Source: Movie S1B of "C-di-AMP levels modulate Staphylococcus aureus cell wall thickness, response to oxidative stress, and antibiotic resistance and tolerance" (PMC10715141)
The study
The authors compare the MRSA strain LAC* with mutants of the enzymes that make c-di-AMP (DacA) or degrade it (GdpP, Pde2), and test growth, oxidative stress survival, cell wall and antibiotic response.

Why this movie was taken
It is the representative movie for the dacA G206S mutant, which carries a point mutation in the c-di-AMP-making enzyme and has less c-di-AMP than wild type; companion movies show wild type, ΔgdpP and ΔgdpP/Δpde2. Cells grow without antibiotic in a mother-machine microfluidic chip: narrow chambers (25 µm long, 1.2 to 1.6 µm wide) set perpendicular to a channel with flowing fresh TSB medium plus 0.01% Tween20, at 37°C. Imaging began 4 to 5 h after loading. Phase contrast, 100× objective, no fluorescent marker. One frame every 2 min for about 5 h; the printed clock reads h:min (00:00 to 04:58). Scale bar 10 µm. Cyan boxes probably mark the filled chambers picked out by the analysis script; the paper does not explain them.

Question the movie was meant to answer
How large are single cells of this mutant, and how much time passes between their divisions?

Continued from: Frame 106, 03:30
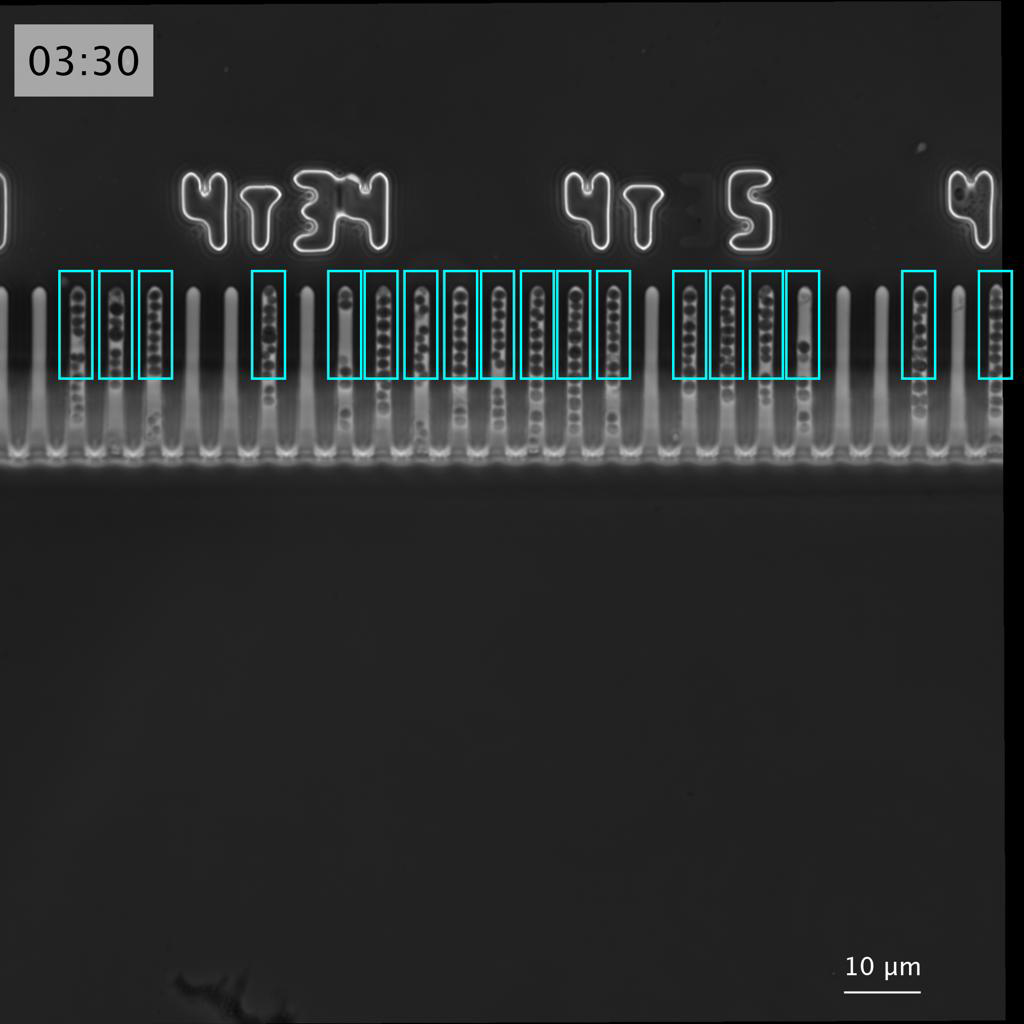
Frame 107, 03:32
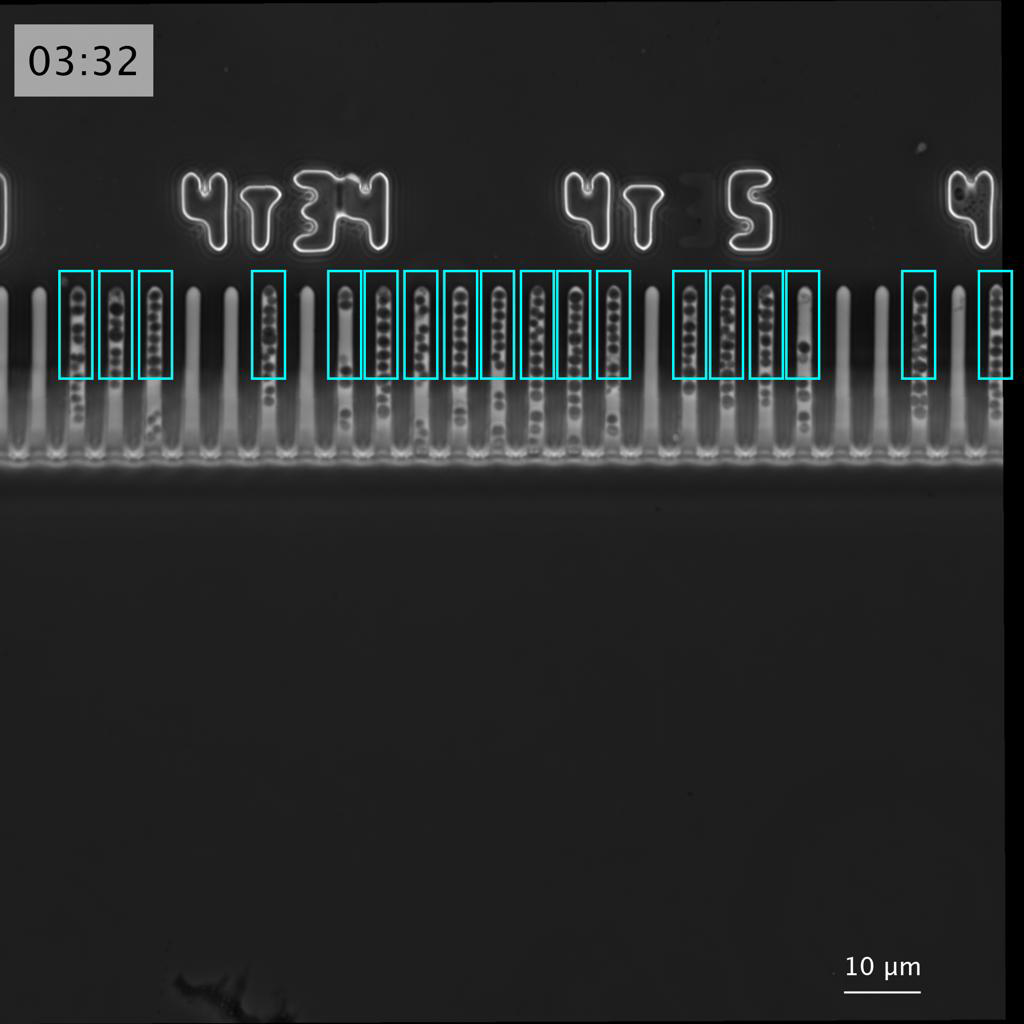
The mutant lineages show no clear new round of division over these 2 min, and their files are mainly loosening. In the first occupied chamber, four touching cocci near the closed end have separated into two pairs. The inner pair stays put while the outer pair moves about 1 µm toward the channel without changing size, so it probably slid. The row's last chamber also opens gaps between its cocci and loses a body near its mouth, and another mouth body disappears from the second occupied chamber.

In the fourth chamber of the group of four, the cell that paled by 03:30 has not regained density, while its partner stays dark. This modestly supports lysis over a passing focus change, and the partner has so far survived its neighbour's probable rupture.

The second and fourth occupied chambers still hold unusually large, dark cocci without an obvious split. Delayed septation or separation could explain them, but phase contrast may hide an internal septum.

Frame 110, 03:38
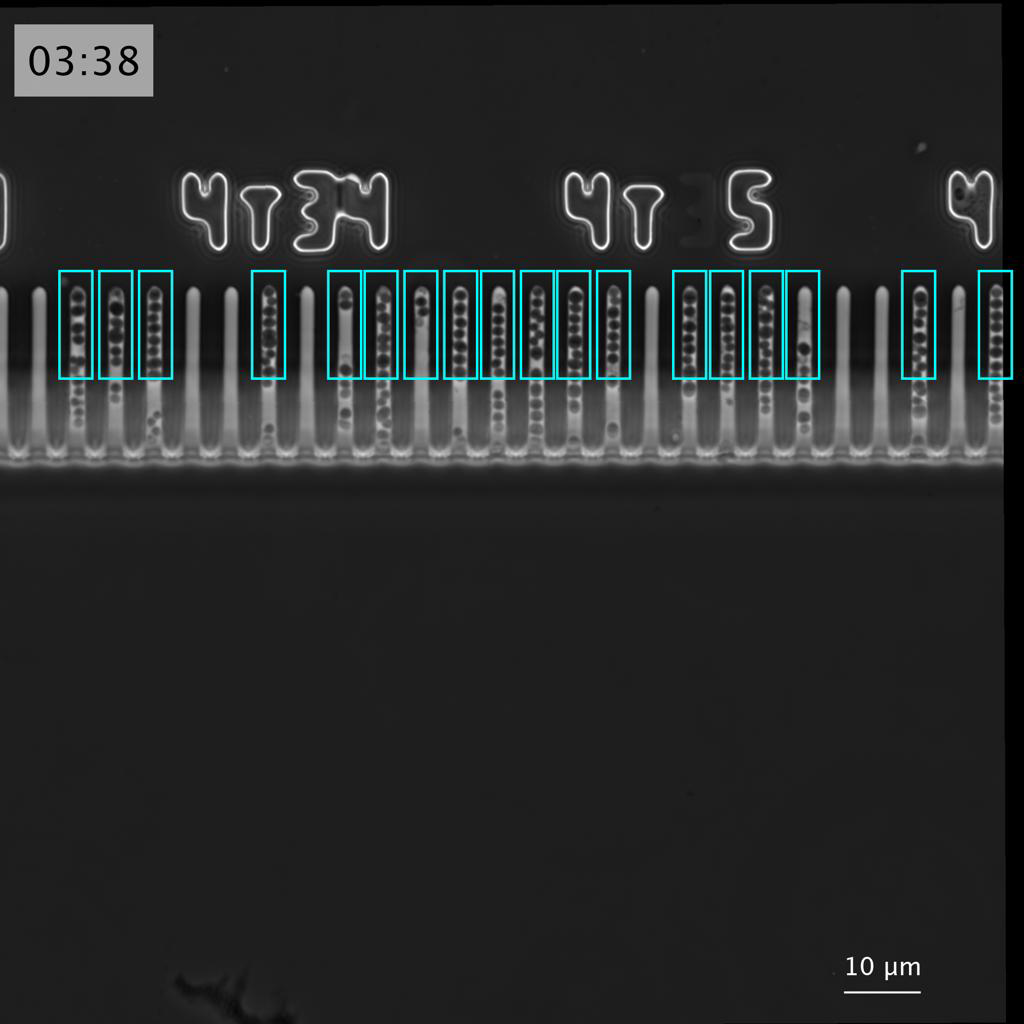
Division and cell loss now act on adjacent lineages within minutes. In the second chamber of the group of eight, a single file of large cocci starts to break up by 03:34 and by 03:36 is a longer, staggered file of smaller cells reaching toward the mouth, so several relatives have probably split almost together.

Its neighbour, the third chamber, was full at 03:34 but by 03:36 keeps only two dense cocci at the closed end. Losing a whole file in 2 min fits cells sliding out better than mass lysis; one small, paler body beside the survivors is probably a damaged cell. These survivors can refound the lineage.

In the fifth chamber, the closed-end coccus loses its density between 03:36 and 03:38 while the rest of the file stays in place, so it has probably lysed. In the fourth chamber of the group of four, the remains of the first lysed cell drift about 3.5 µm outward by 03:38 and the paled partner becomes hard to see, as expected of emptied walls breaking up. The dark partner survives and keeps growing.

The large cocci in the second and fourth occupied chambers still show no clear split, which suits a delay in separation but does not prove one.

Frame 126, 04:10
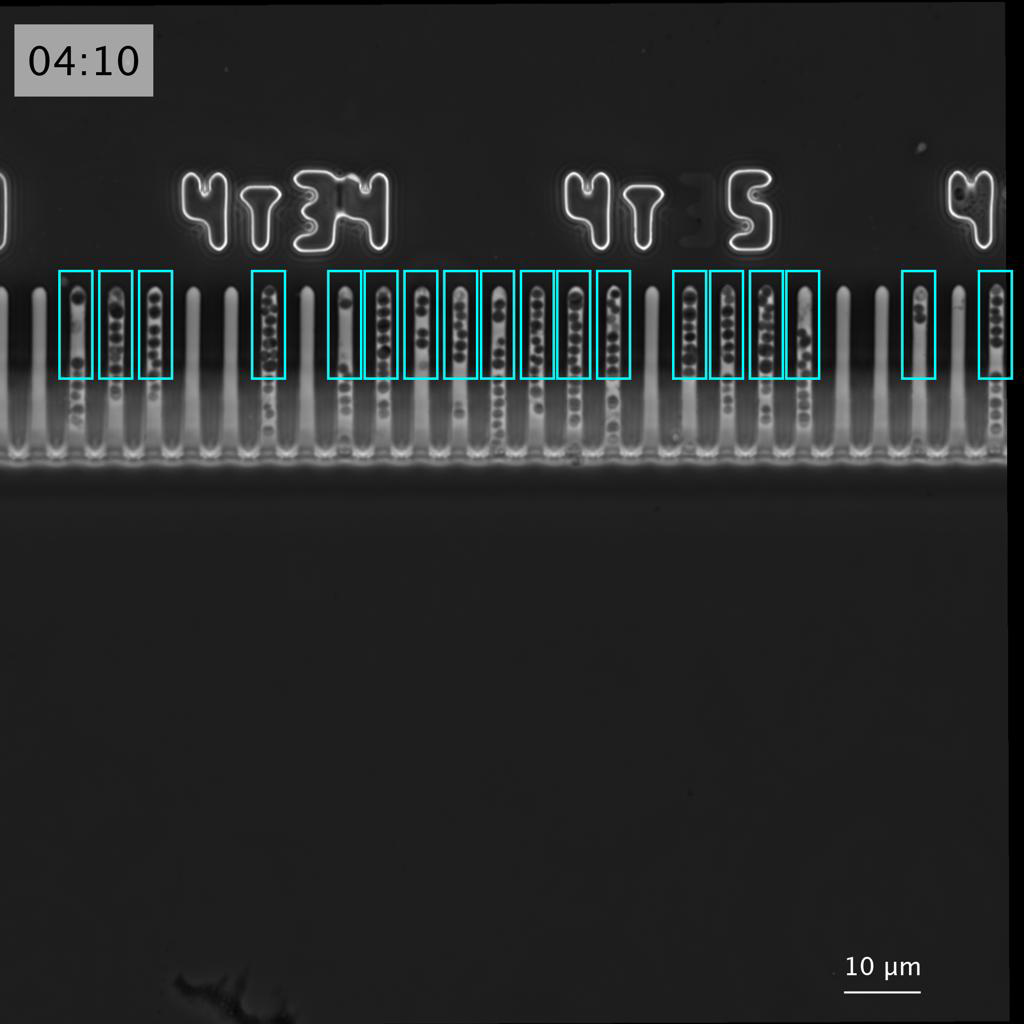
The mutant lineages recover from lost cells by dividing, but several cells also lose their contents. In the third chamber of the group of eight, the two closed-end survivors split at about 03:48 and 03:52, and their four daughters are now enlarging, so they are refounding their lineage.

The second-to-last chamber loses nearly all its file by 04:08, probably by sliding. Two minutes earlier its large closed-end coccus had turned into a pale, textured body, so it probably lysed in place; a touching pair survives beside it. Within minutes the outer partner of death differs elsewhere: in the group of eight's first chamber the inner cell of the long-static closed-end pair pales by 04:08, while its partner stays dark. The closed-end coccus of the fourth chamber and a pair in the first occupied chamber fade over 10 to 16 min instead, suggesting slow leakage or a shift in focus.

In the group of four's fourth chamber, the surviving partner enlarged and then split into offset cells by about 04:02. The older remnants have thinned to faint debris. Cells beside a probable lysis can thus proliferate.

In the group of eight's second chamber, the daughters of 03:36 have enlarged but not split by 04:10, so some cycles exceed 30 min.

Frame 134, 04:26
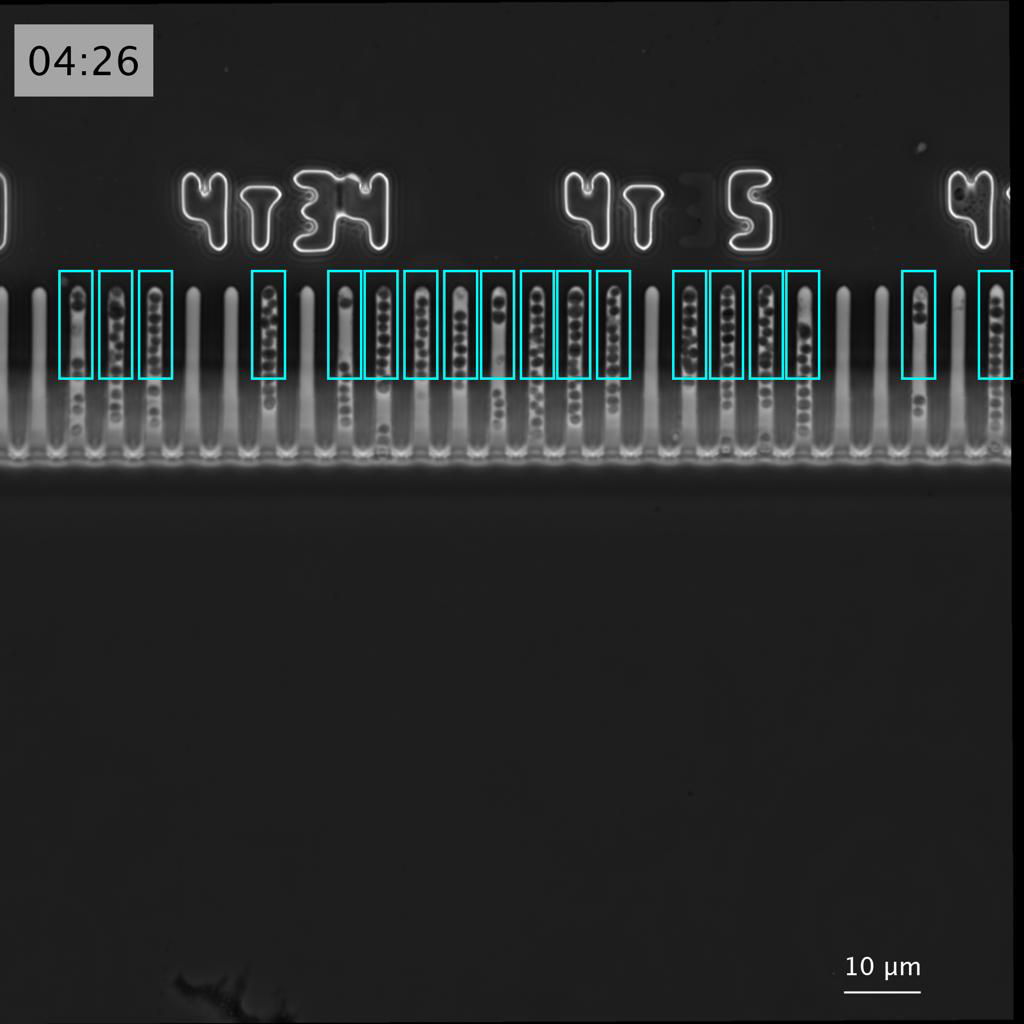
The mutant lineages pass through another wave of division, and even sparsely populated chambers keep producing cells. In the group of eight's third chamber, all four granddaughter cocci of the two survivors split between 04:16 and 04:20. Their mothers separated at 03:48 and 03:52 and nothing left the chamber meanwhile, so these are followed intervals of 26 to 32 min, and kin divided almost together.

In the last chamber, a few large, spaced cocci persist until about 04:22 and smaller cells appear by 04:24, although sliding also lengthened that file. In the group of four's first chamber, one inner coccus splits by 04:12 and another by 04:20, so division there is not fully synchronous.

In the stripped second-to-last chamber, a pair near the mouth moves inward by 04:12 and remains, while the closed-end pair slowly enlarges beside the pale remnant. The group of eight's fifth lineage loses cells beyond its closed-end cocci. A small dense body there, which had not grown since about 03:42, paled between 04:10 and 04:12, another probable lysis. In the group of four's fourth chamber the survivors near the debris have grown into an unusually large, dark coccus.

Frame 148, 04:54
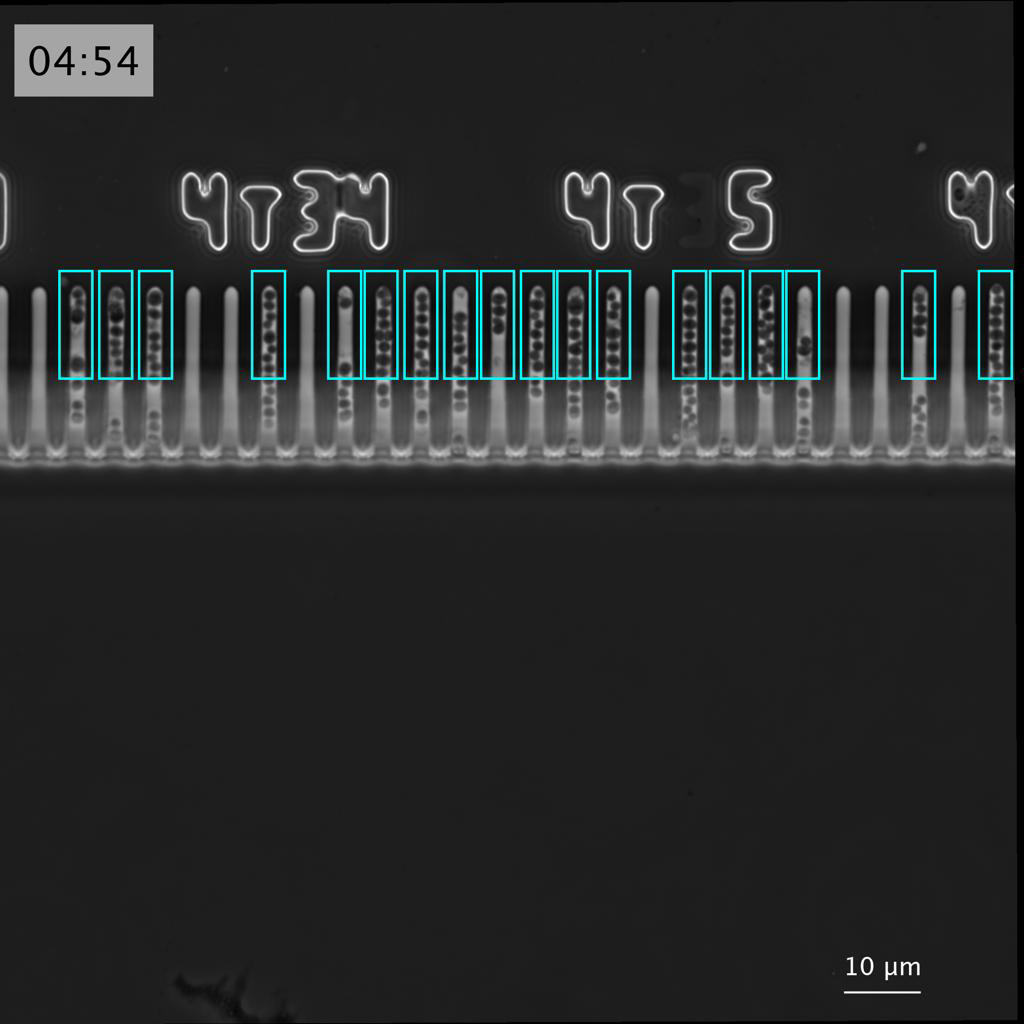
The mutant lineages are still recovering from cell loss by dividing, although sliding keeps thinning their outer ends. In the stripped second-to-last chamber, one coccus of the closed-end pair splits by 04:38 and the other by 04:48, about 32 and 42 min after they separated from each other at 04:06, so this lineage cycles more slowly. The pair near the mouth has become a cluster of smaller, offset cells. The group of eight's fifth lineage behaves similarly: its outer cells drift toward the mouth by 04:36 and then disappear, while its closed-end coccus splits by 04:40.

In the group of eight's third chamber, the refounded lineage starts its next round by 04:48 to 04:50, roughly 28 to 30 min after the last. In the group of four's first chamber, small cells become a regular file of larger cocci, as expected when daughters build new wall.

In the fourth chamber, the oversized dark coccus becomes uneven by 04:34 and then a clump of several bodies, so it has probably fragmented into daughters after delayed separation. The clump slides outward, and at 04:54 only two dense bodies remain in its place with pale material beside them, so part of it may have lysed.

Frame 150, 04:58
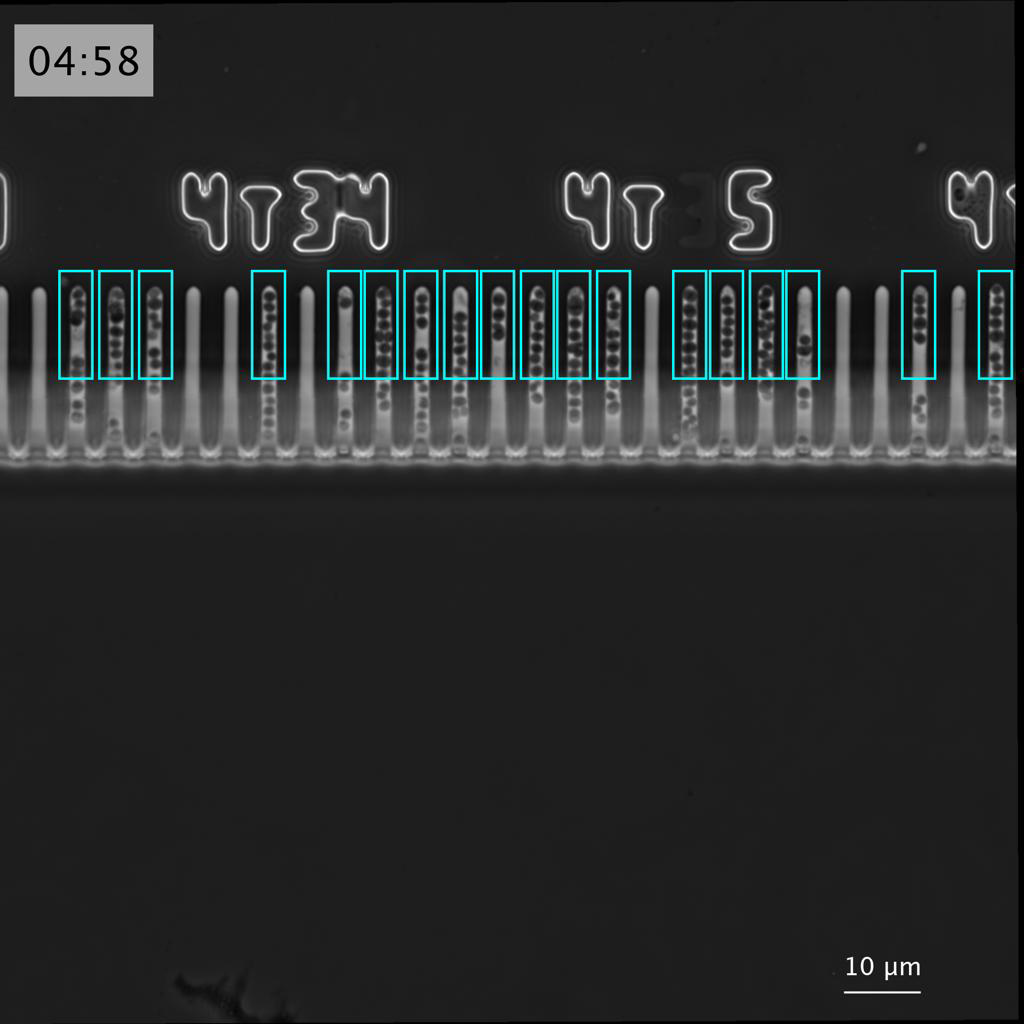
The mutant lineages end the movie still growing and dense, but over these 4 min cells sliding toward the channel reshape the files more than division does. In the third chamber of the group of eight, a continuous file breaks by 04:56: about three cocci stay at the closed end while their outer relatives, unchanged in size, shift toward the mouth. The first chamber's outer cells also recede, leaving its closed-end coccus, which has neither grown nor split visibly for more than two hours. Cells near the mouth leave the second-to-last chamber and the fourth of the group of four. In that fourth chamber, the two dense bodies remain among the survivors, with pale material beside them.

Division probably continues in the third occupied chamber, where cocci near the closed end now look smaller and offset.

Over five hours, low c-di-AMP has thus allowed repeated division, while about a dozen cells in six of the eighteen chambers abruptly lost their density and a few others arrested. Followed cells took roughly 26 to 42 min between separations. Whether low c-di-AMP changes that interval requires the same tracking in wild type.

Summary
*Staphylococcus aureus* cocci divide by enlarging, building a septum and splitting abruptly into daughters that must rebuild wall. DacA G206S mutant lineages repeated this cycle for five hours. Large cocci nearly spanning their chambers gave way to smaller cells; four kin split together at 04:16 to 04:20, while others spread over about 10 min (02:06 to 02:16). Daughters regrew over 20 min or more. Neighbouring lineages were usually out of step.

Cells also left through the open ends. Files slid, mostly outward and sometimes back, too fast for growth alone, so channel flow and loose packing probably contributed. After the loss at 03:36, two survivors refounded a full file by 04:20. The lineage stripped at 04:08 was recovering by 04:54.

About a dozen dense cells in six of eighteen chambers turned pale in place, mostly within 2 min, from 00:48 to 04:12, probably by lysis. Two of them lay in the group of four's fourth chamber (02:52, 03:30). Their neighbours usually stayed dense, and some went on to divide. Most chambers ended full of dense cocci, so the mutant can sustain growth in this medium.

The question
The movie answers this approximately. Outlined cells have a median diameter near 1.4 µm (middle 80% about 1.1 to 1.7 µm). The same outlining gives about 1.25 µm in the wild-type movie, 1.1 µm in ΔgdpP and 0.9 µm in ΔgdpP/Δpde2. Mutant cells are thus larger although their empty chambers are narrower (about 1.65 against 1.8 to 1.9 µm). The values are limited by phase halos and confinement, with one movie per strain, but other work also found this mutant larger than wild type (PMC5836111) and ΔgdpP smaller (PMC3164647).

In an isolated lineage, cells that separated at 03:48 and 03:52 had daughters that split at 04:18 to 04:20, an interval of 26 to 32 min. A pair separated at 04:06 elsewhere took about 32 and 42 min. These few cells, with 2 min sampling, cannot show whether the interval differs from wild type. In bulk cultures the same mutation sped up, slowed or left growth unchanged, depending on the strain (PMC3754961).

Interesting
Probable lyses clustered: four in the group of eight's first chamber (01:50, 02:06, 02:18, 04:08) and two each in its fifth and sixth chambers and in the group of four's fourth. Some victims had first overgrown (01:44) or stayed undivided for nearly an hour (02:18). An inherited septal defect under high turgor could explain this, yet the same mutation reduced autolysis in bulk tests (PMC3754961), and the wild-type movie also shows at least two pale remnants. I am fairly sure of lysis and unsure of its cause. Propidium iodide with a membrane dye would test it, as would adding osmoprotectant or varying potassium across strains.

A touching pair at the closed end of the group of eight's first chamber stayed the same from before 02:00; one cell paled at 04:08 and the other was unchanged at 04:58. Large undivided cocci also sat in the second and fourth occupied chambers up to 03:38. Arrest after septation is likely for the pair; for the others, delayed separation is only possible. Septal wall labelling with FtsZ imaging would help.

Kin often divided together while neighbouring chambers did not. Inherited timing is likelier than a shared cue, though sliding can mimic a division wave. I am moderately sure; sister-cell correlations in tracked lineages, compared with wild type, would test it.

